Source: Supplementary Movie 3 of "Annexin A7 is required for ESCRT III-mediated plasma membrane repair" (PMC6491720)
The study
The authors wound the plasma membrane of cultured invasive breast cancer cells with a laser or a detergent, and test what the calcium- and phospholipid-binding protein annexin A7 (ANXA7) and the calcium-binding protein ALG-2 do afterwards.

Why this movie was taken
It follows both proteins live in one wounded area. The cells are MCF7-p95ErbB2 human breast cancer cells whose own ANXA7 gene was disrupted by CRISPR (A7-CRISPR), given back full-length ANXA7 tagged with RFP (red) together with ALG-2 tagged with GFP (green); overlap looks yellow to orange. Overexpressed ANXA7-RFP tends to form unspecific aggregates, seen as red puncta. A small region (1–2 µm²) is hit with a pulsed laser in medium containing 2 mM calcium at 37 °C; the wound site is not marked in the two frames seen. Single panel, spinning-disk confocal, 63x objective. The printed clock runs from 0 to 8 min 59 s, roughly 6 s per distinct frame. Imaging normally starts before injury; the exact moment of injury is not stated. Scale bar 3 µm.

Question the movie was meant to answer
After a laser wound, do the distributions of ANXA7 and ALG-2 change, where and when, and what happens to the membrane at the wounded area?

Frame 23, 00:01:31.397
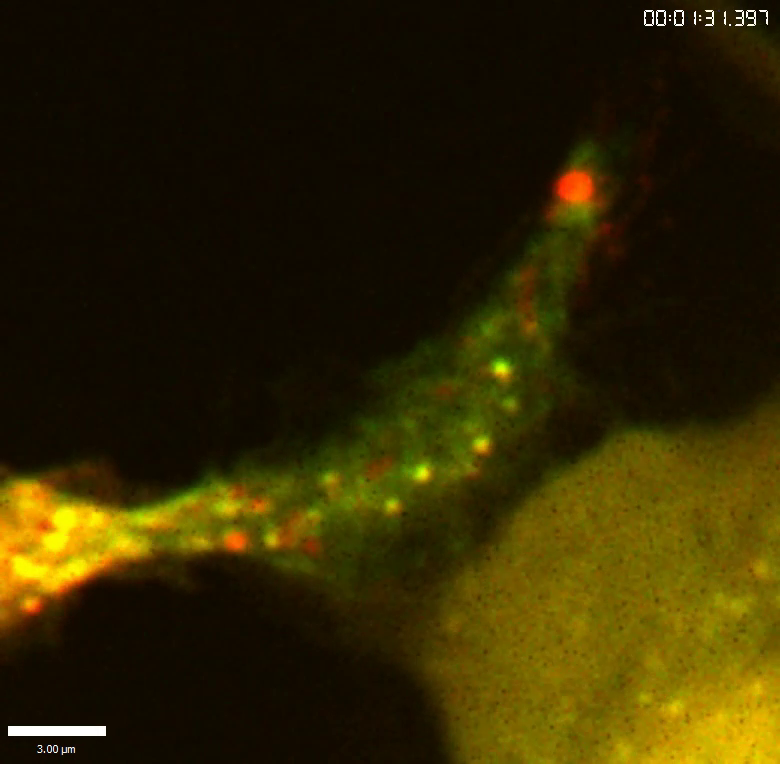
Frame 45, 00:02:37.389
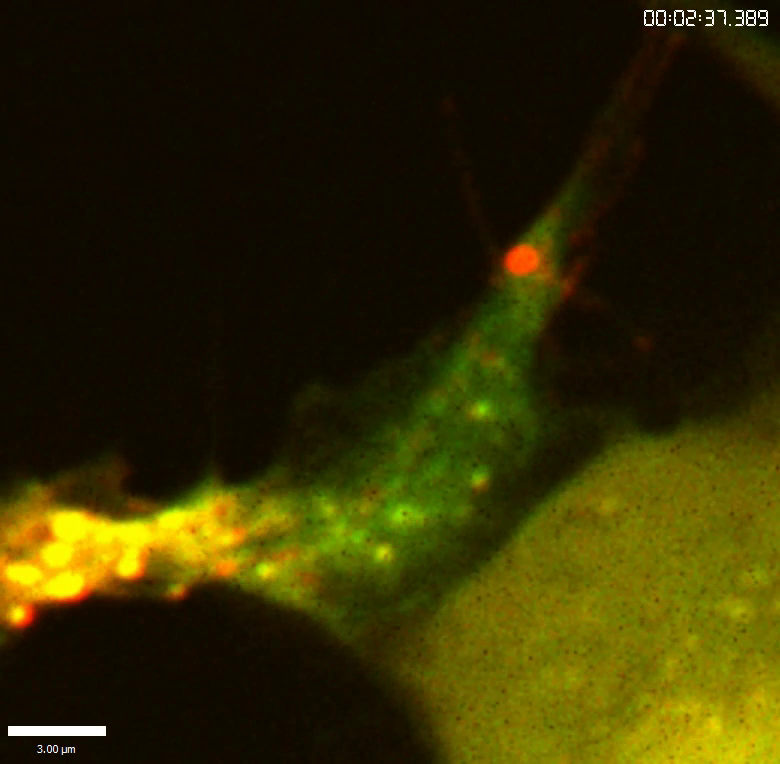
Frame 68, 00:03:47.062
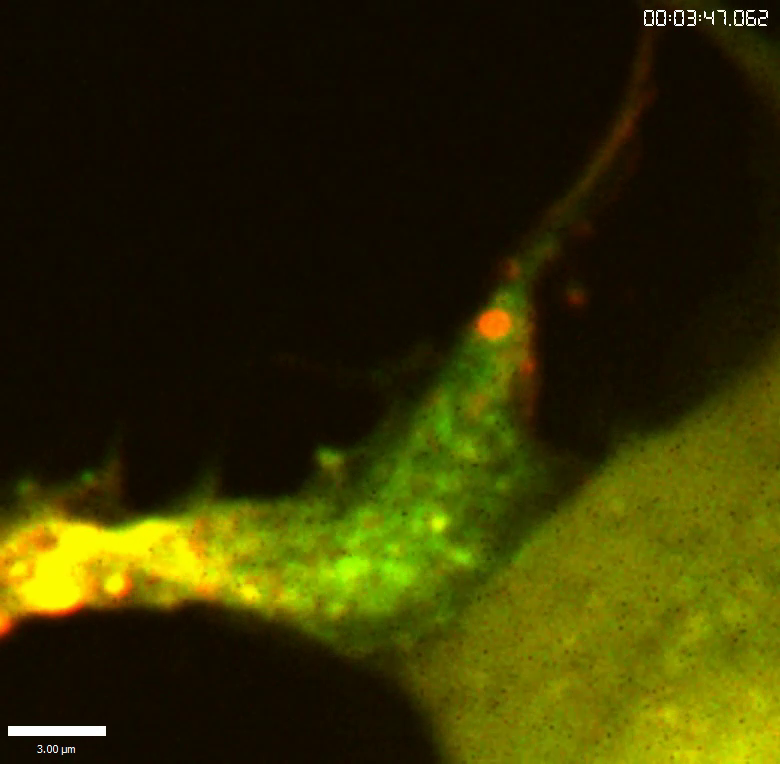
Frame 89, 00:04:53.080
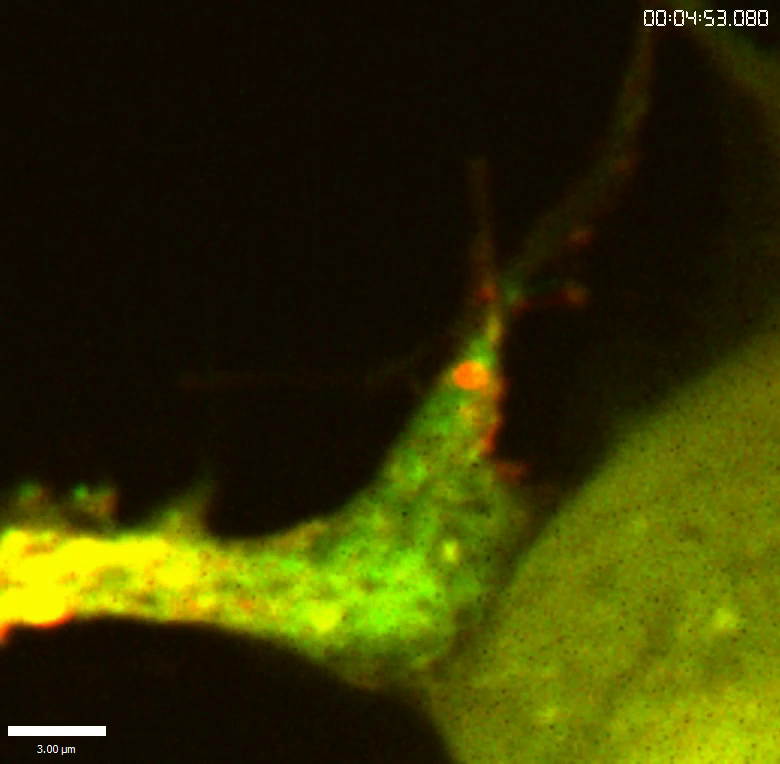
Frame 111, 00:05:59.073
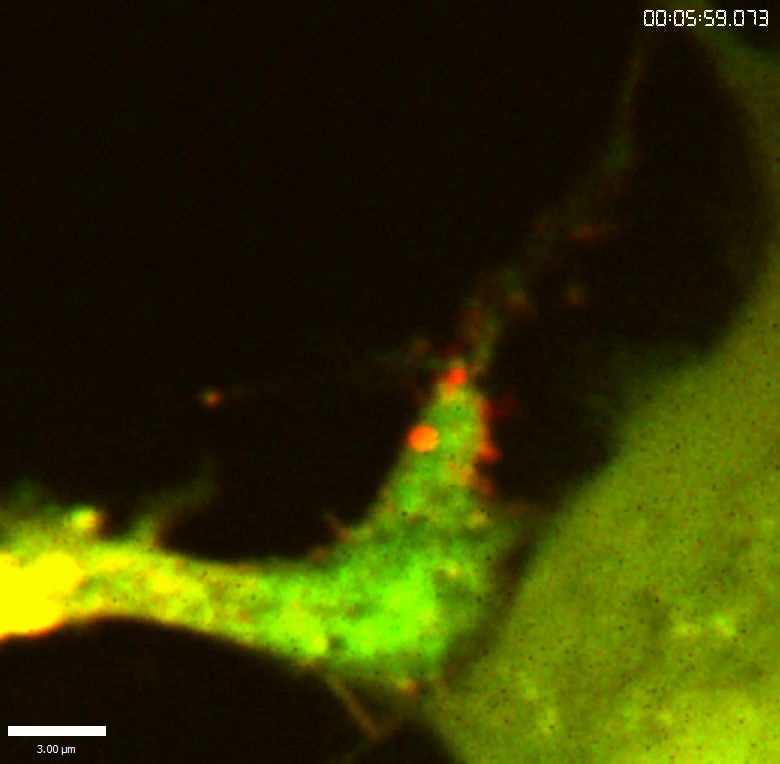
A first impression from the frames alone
ALG-2 is retained in patches where ANXA7 is depleted, then the difference disappears. Seen: from about 1:31 the mid-protrusion is ALG-2-rich relative to the neighbouring cell, and from about 6:05 to 7:41 an ALG-2-rich interior contrasts with ANXA7-rich edge beads. The earlier notes put the relative excess at about 1.5-fold at 2:37 and nearly 2-fold at 7:23. Known: ALG-2 has calcium-dependent partners other than ANXA7. Inference: one calcium signal sorts the two proteins to different membranes, ANXA7 to the surface and ALG-2 to internal membranes, so ALG-2 retention need not depend on ANXA7. Bleaching of RFP and near-saturated ALG-2 limit the exact ratio.

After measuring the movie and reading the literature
Two repair proteins part ways inside a wounded protrusion
In one wounded cell, the repair protein ALG-2 built up inside a protrusion for about six minutes while its partner annexin A7 was relatively depleted there and gathered in beads at the surface; the difference then collapsed within about 15-30 seconds, as the protrusion finished shedding its tip.

After wounding, ANXA7 and ALG-2 are expected to act as one complex at the damaged membrane. In this single cell they do so only in places. I divided the green/red ratio of the protrusion by that of the neighbouring cell in the same frame, which removes steady RFP loss. Before injury the ratio is about 1, although the protrusion is half as bright, and boxes within the neighbour vary by about 5%. From 0:55 the interior turns ALG-2-rich, reaching 1.35-1.41 at 2:37-3:20. At the bend the ratio reaches 1.6-1.66 by 7:05-7:35, in 49 of 55 tiles at 7:05. Beads at the cone are mostly the reverse: 195 of 241 detections lie below 1, though these are repeat looks at the same beads.

'Retained' needs changing: green first holds while red falls, then more than doubles. Early puncta contain both proteins in different proportions, so the split is partial.

The end is abrupt. As the neck comes apart, the ratio falls from 1.60 (frame 143) to 1.17 (frame 147) and 0.87 (frame 155). At the key step red rises 23% and green 3%, with 5% of pixels clipped, so ANXA7 is entering the interior. Later values are approximate because of clipping. Resealing and a fall in calcium would explain it, but neither was imaged.

Does ALG-2 need ANXA7 to build up inside? The paper's Fig. 4d-e says no: with an ANXA7 mutant that stays put, ALG-2 forms bright puncta and rises about tenfold. ALG-2 also accumulates diffusely without ANXA7. Which membranes hold it is untested. ER exit sites are a candidate, since calcium release drives ALG-2 there in HeLa cells, and purified ALG-2 can bind acidic membrane. Alternatively, ANXA7 is drained away and excess ALG-2 stays in the cytosol.

Evidence against generality is real. None of three other movies shows the whole sequence. Movie 4 has a smaller rise and a slow return, and there ALG-2 leaves the deposit faster than ANXA7. Movie 5 shows an ANXA7-rich wound and an ALG-2-rich distance, but without a bleaching reference or a collapse. Movie 1's colour labels conflict. Figs 2b and 4b plot the two proteins moving together. Fig. 4g prints the green core and red beads without comment. The observation is sound, its ingredients are known, and the same-cell parting and remixing is the undescribed part, seen once.

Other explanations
1. ANXA7 drained by a stronger sink, leaving excess ALG-2 soluble rather than bound. For: red drops first while green stays level; late green lies in broad patches; the late red rise could be return from the sink. Against: puncta, mottled texture, and green rising well above baseline. About 25%; not excluded by this movie.
2. RFP bleaching alone. For: neighbour red falls 152 to 80. Against: normalised per frame, uniform neighbour, and a reversal. Under 5%.
3. Clipping or display curve. For: 16-23% clipped after 7:53, so the late overshoot below 1 is uncertain. Against: rise and first half of the fall happen at 1-6% clipping. Under 5%.
4. GFP brightening when the RFP partner leaves (FRET). For: they bind. Against: neighbour green rises about 30% while its red nearly halves; bend green rises over 3-fold. About 5%.
5. Thickening or refocus at 7:45. For: the process rounds up, and green does rise at frame 149. Against: at frame 147 red rises 23% and green 3%; thickening raises both. About 10% as a contributor, near zero as sole cause.

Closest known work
Nearest: PMC6491720 (source, opened). Same: ALG-2 accumulates inside wounded cells without working ANXA7 (Figs 2, 4d-e). Left as new: both proteins present in one cell, parting by measured ratio and remixing as the tip detaches.
PMC10907313 (passages opened): calcium release makes ALG-2 form puncta at Sec31A-positive ER exit sites; it binds acidic membranes directly. Differs: thapsigargin in HeLa cells, no wound, no ANXA7 followed in the passages read.
PMC9436306 (passages opened): ALG-2 binds acidic membranes on its own, and discusses the source's negative result at 10% PS. Differs: in vitro.
PMC5037681 (passages opened, review): ALG-2 partners include Sec31A, ESCRT-I, ALIX, ANXA7 and ANXA11.
PMC10860759 (passages opened): ANXA7 reaches damaged lysosomes without ALG-2. Differs: lysosomes, opposite knockdown.
Listed only, not opened: PMC9527316, PMC5696365, PMC11398502. Six searches of the open subset found no paper following the pair parting and remixing in one wounded cell; that is a limited search.

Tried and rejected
Raw channel ratio (neighbour's own G/R drifts 0.71 to 1.79). Means over unclipped pixels only (biased after 7:50; replaced by medians). 'ALG-2 puncta lack ANXA7' (rejected, correlation 0.5-0.73). The bead-to-core ratio from the strict mask as a headline (dropped: the mask selects for low ratio; unselected bead count used instead). 'ANXA7 is always released first' (rejected: Movie 4 shows ALG-2 leaving the deposit faster). Timing of single debris particles (channels offset in moving debris). One movie-5 script ran out of memory and was rerun.

